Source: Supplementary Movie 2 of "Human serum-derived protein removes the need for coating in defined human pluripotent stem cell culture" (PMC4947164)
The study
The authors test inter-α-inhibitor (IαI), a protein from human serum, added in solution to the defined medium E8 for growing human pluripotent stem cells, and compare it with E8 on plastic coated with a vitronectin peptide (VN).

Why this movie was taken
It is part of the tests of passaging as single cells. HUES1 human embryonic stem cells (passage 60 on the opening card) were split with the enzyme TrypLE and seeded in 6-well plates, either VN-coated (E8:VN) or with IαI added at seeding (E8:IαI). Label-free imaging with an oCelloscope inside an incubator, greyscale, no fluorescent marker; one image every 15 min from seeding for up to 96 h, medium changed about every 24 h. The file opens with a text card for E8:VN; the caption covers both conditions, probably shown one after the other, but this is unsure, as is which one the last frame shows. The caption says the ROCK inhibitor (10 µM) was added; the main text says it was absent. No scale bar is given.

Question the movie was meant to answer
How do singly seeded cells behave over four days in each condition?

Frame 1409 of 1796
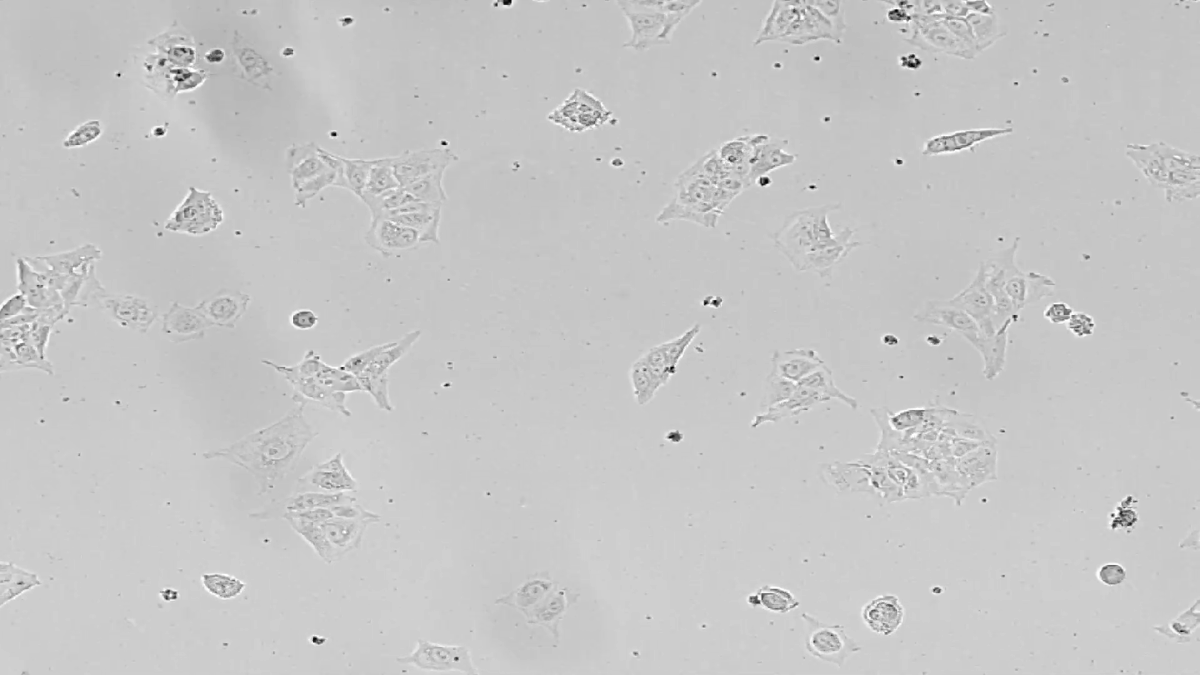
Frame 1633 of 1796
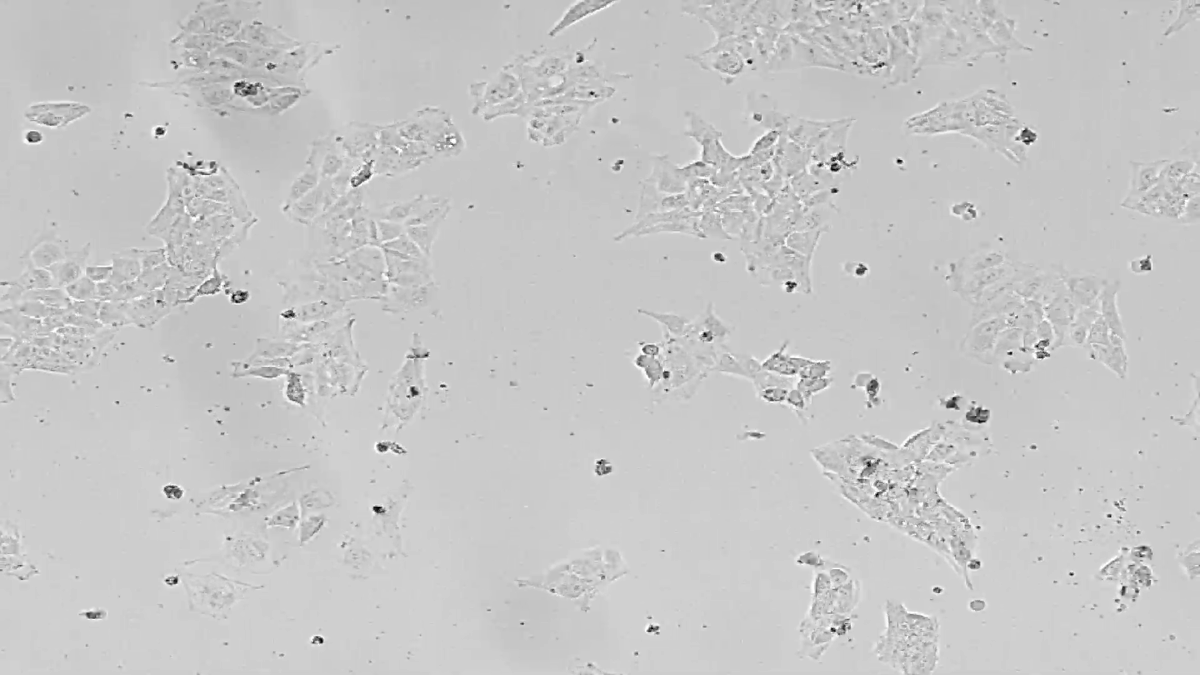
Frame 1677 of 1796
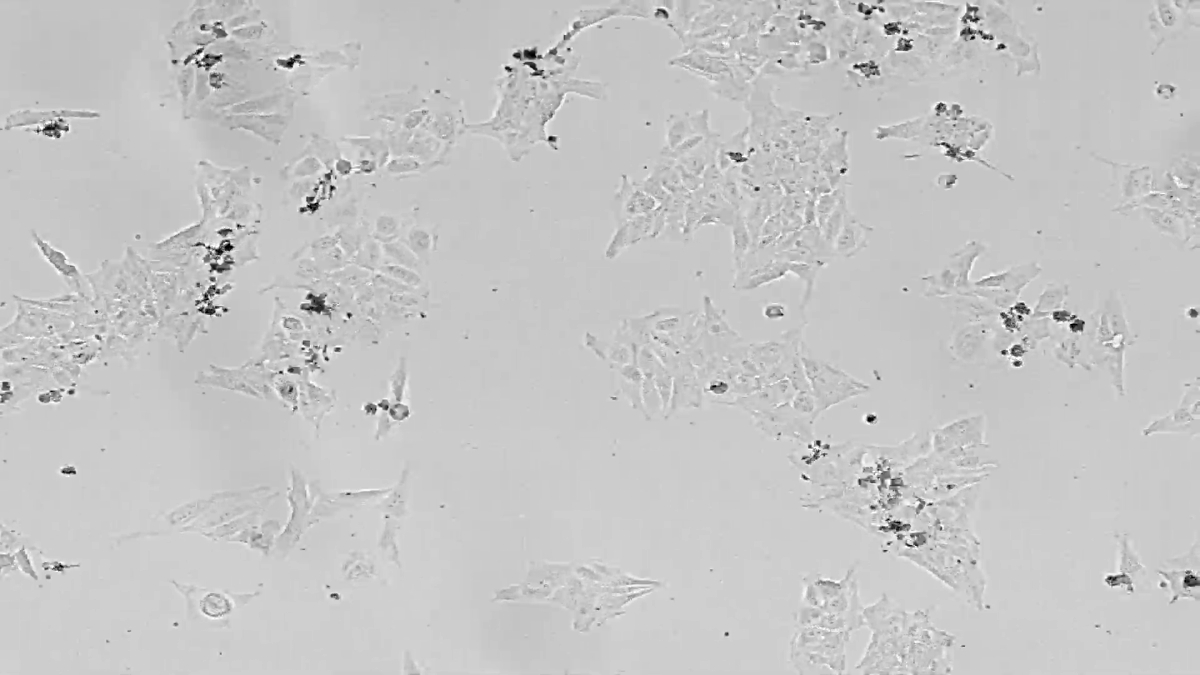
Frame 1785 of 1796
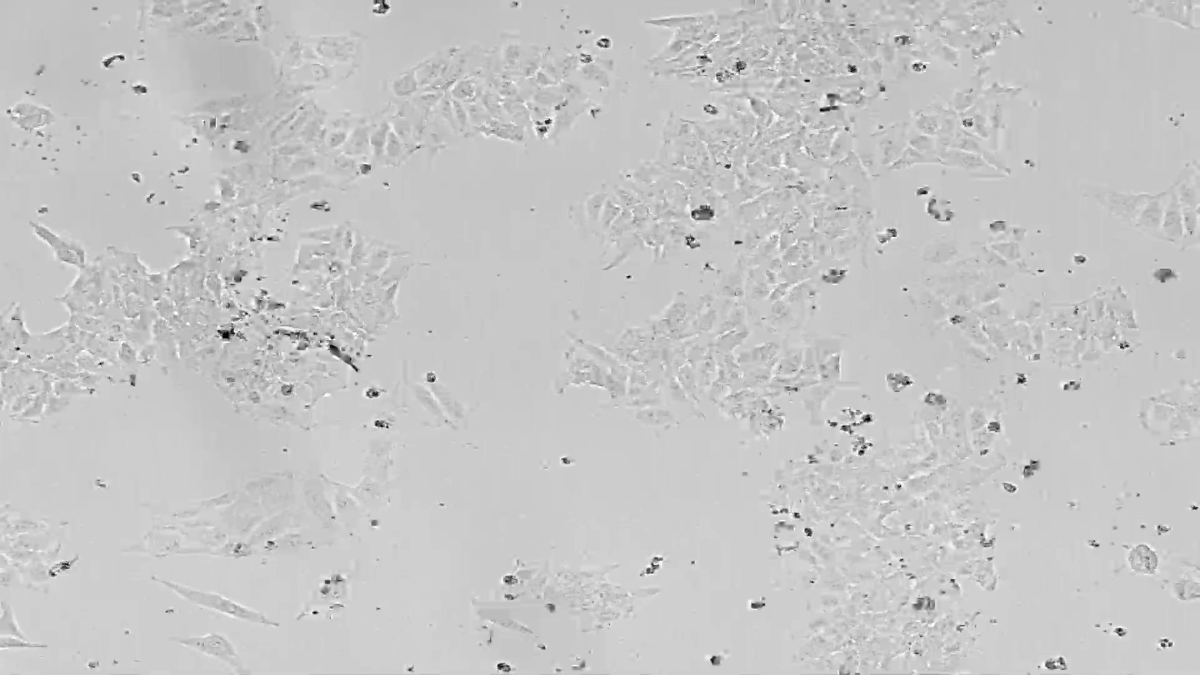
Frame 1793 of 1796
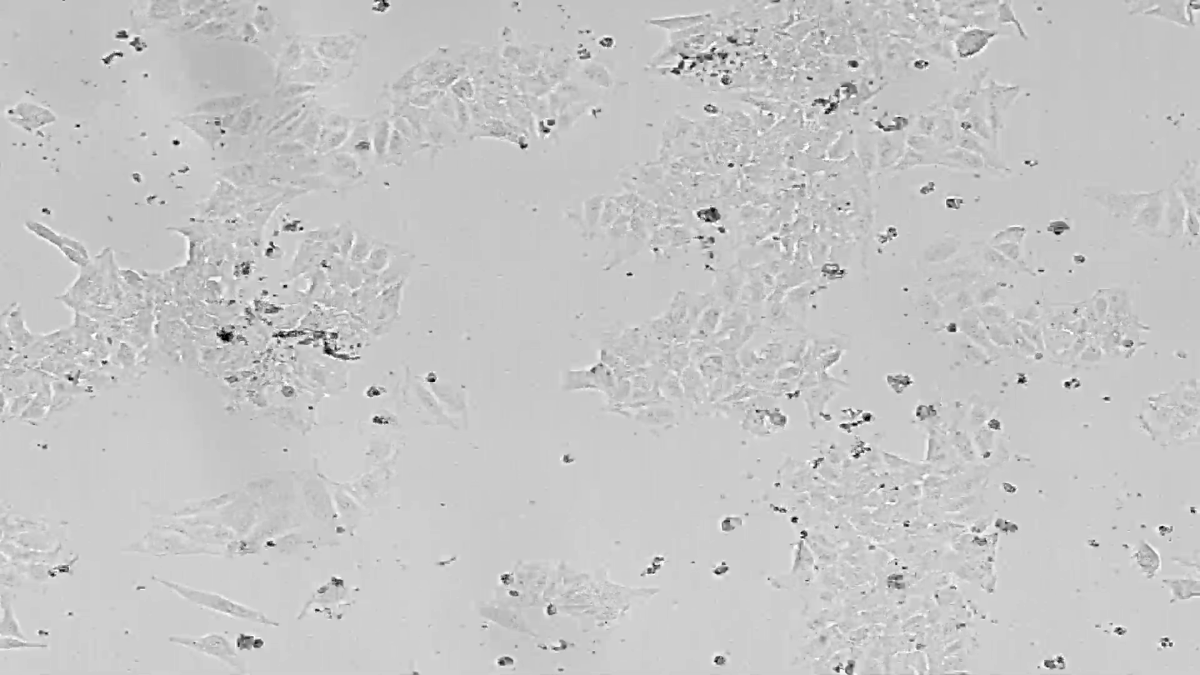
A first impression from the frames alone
Small colonies contract as units and re-spread, sometimes within about an hour, and gain cells across the cycle. Seen: at 1434 the right-hand small group is flat with about four cells. At 1485 it is a smaller, thick-edged body with concave sides, and at 1537 it is flat again at the same place with roughly twice as many cells. The neighbouring tailed group and the upper-centre group are also compact at 1485 and flatter at 1537, while the larger sheet between them stays broadly spread. At 1633 a right-central group has thick-edged, pulled-in cells, and by 1639 it is a flat star. Established: rounding at mitosis and ROCK-myosin contraction can both draw cells in reversibly. Inference: these are either near-synchronous divisions in a clone descended from one cell, or group-wide contractile pulses that larger sheets resist. Either way, retraction in IαI is often reversible, whereas on VN it was followed by loss. Sampling is too sparse to prove synchrony.

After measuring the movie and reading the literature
Small stem-cell groups shrink, then re-spread
Small groups of human stem cells pull in and spread out again, mostly when their cells divide close together in time; in the one counted exception a group of four cells shrank and largely re-spread with no gain in cells.

What cannot be settled comes first. The movie carries no nuclear or myosin label and no inhibitor was tested, so the cause of any contraction is untested. Nuclei were counted by eye, and two of the five contractions followed could not be counted afterwards.

The small groups in the IαI half do shrink and re-spread, and this is not drift or focus: drift was about a pixel and neighbouring groups stayed sharp and flat.

Cell division is the main explanation. Across 2 of 3 counted contractions the nuclei doubled. The right-hand group had four nuclei at frame 1441 and eight at 1528, with rounded, dividing cells between; its area fell 35% and then rose above the start. The tailed group went from about four to eight or nine. A scan of the whole field found six sites of sudden loss of area: three were divisions, one a mask error, two unclear. In Movie 3, one colony followed from one cell drew in at division in three clear dips out of four. Groups of related cells dividing close together will shrink as units, as expected from mitotic rounding. The timing is loose, over about three hours in the right-hand group, and its descent from one cell is inferred.

One counted event goes against division. A satellite of the upper-centre sheet lost 44% of its area between two kept images, with four nuclei before and four after, and regained about 85% by 1507. One division balanced by one loss is not excluded. In a later event of the right-hand group, lens-shaped dark cells appeared in part of the group, then in nearly all, and the area returned within about 40 minutes; nuclei afterwards were unreadable, so division remains possible. No event showed both spread from cell to cell and an unchanged count. The scan confirmed no further case, though it also missed these events.

Two parts of the finding fail or stay open. Larger sheets do not resist: their edges pull in and recover. The contrast with VN is untested: two VN colonies in Movie 1 retract and recover by eye, but their area tracks did not show it.

The passages, Figures 2 and 3 and Supplementary Figure 6 report survival at end points, not shape over time. The nearest paper opened, PMC4743914, reports hESC colony contraction followed by growth, but not tied to division. The result is mostly ordinary division, with one unexplained retraction. Nuclear and myosin reporters imaged every few minutes would decide.

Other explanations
Division explains all events: for, 2 of 3 counts, 3 of 6 scan sites; against, U2 4 to 4 and lens-shaped cells in event 5. 0.35, because events 4 and 5 cannot be counted afterwards.
Contractile pulses alone: against, doubling and visible divisions. 0.03.
Focus, drift or segmentation: against, drift about 1 px and neighbours sharp and flat; 1 of 6 scan sites was such an artefact. 0.02 for events 1-5.
Field-wide trigger: B-T rates correlate 0.37 (no circular shift as high), B-U2 p 0.065, T-U2 p 0.078; the test is weak because of shared growth. Many groups stay flat. 0.1 as a contributor.
Debris or dying cells trigger retraction: dark debris lies near B at 1621-1633; not tested. 0.15.

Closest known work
Nearest opened: PMC4743914 (passages). hESC colony area by phase-contrast video: all colonies contract for about 8 h, healthy ones then grow; dying ones contract a second time. Same: colony-level contraction followed by growth. Differs: attributed to transfer to the microscope, not to division. What is left as new: contraction of small groups timed to cell division, and one counted retraction without cell gain.
PMC4110749 (opened, passages): myosin contraction kills dissociated hESC; no reversible group retraction in passages read.
PMC4585647 (opened, passages): hPSC behaviour by time-lapse; none found.
PMC6414319 (opened, passages): reversible myosin-driven blebbing in freshly plated hESC, single-cell scale.
PMC4696517, PMC9106588 (abstracts only): mitotic rounding by actomyosin and adhesion loss, the known basis of the division-linked part.
PMC7594744 (abstract only): sister mouse ES cells are correlated in timing of exit from pluripotency.

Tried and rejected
Nuclear count of B after 1645: blurred and overgrown. Area tracks of VN colonies in Movie 1: do not support the eye reading. U1, G3 and large-sheet area steps: merge or split errors. Timing correlations as proof of a common trigger: weak. Whole-field scan for further non-mitotic retractions: none confirmed, one unresolved, and known events missed. 'Retraction on VN is followed by loss': in one crop of the VN single-cell section cells re-extend several times before rounding up; no count was made, so the contrast is untested. Earlier draft claims that retraction fully reverses without cell loss, and that pulsing is general, were withdrawn.

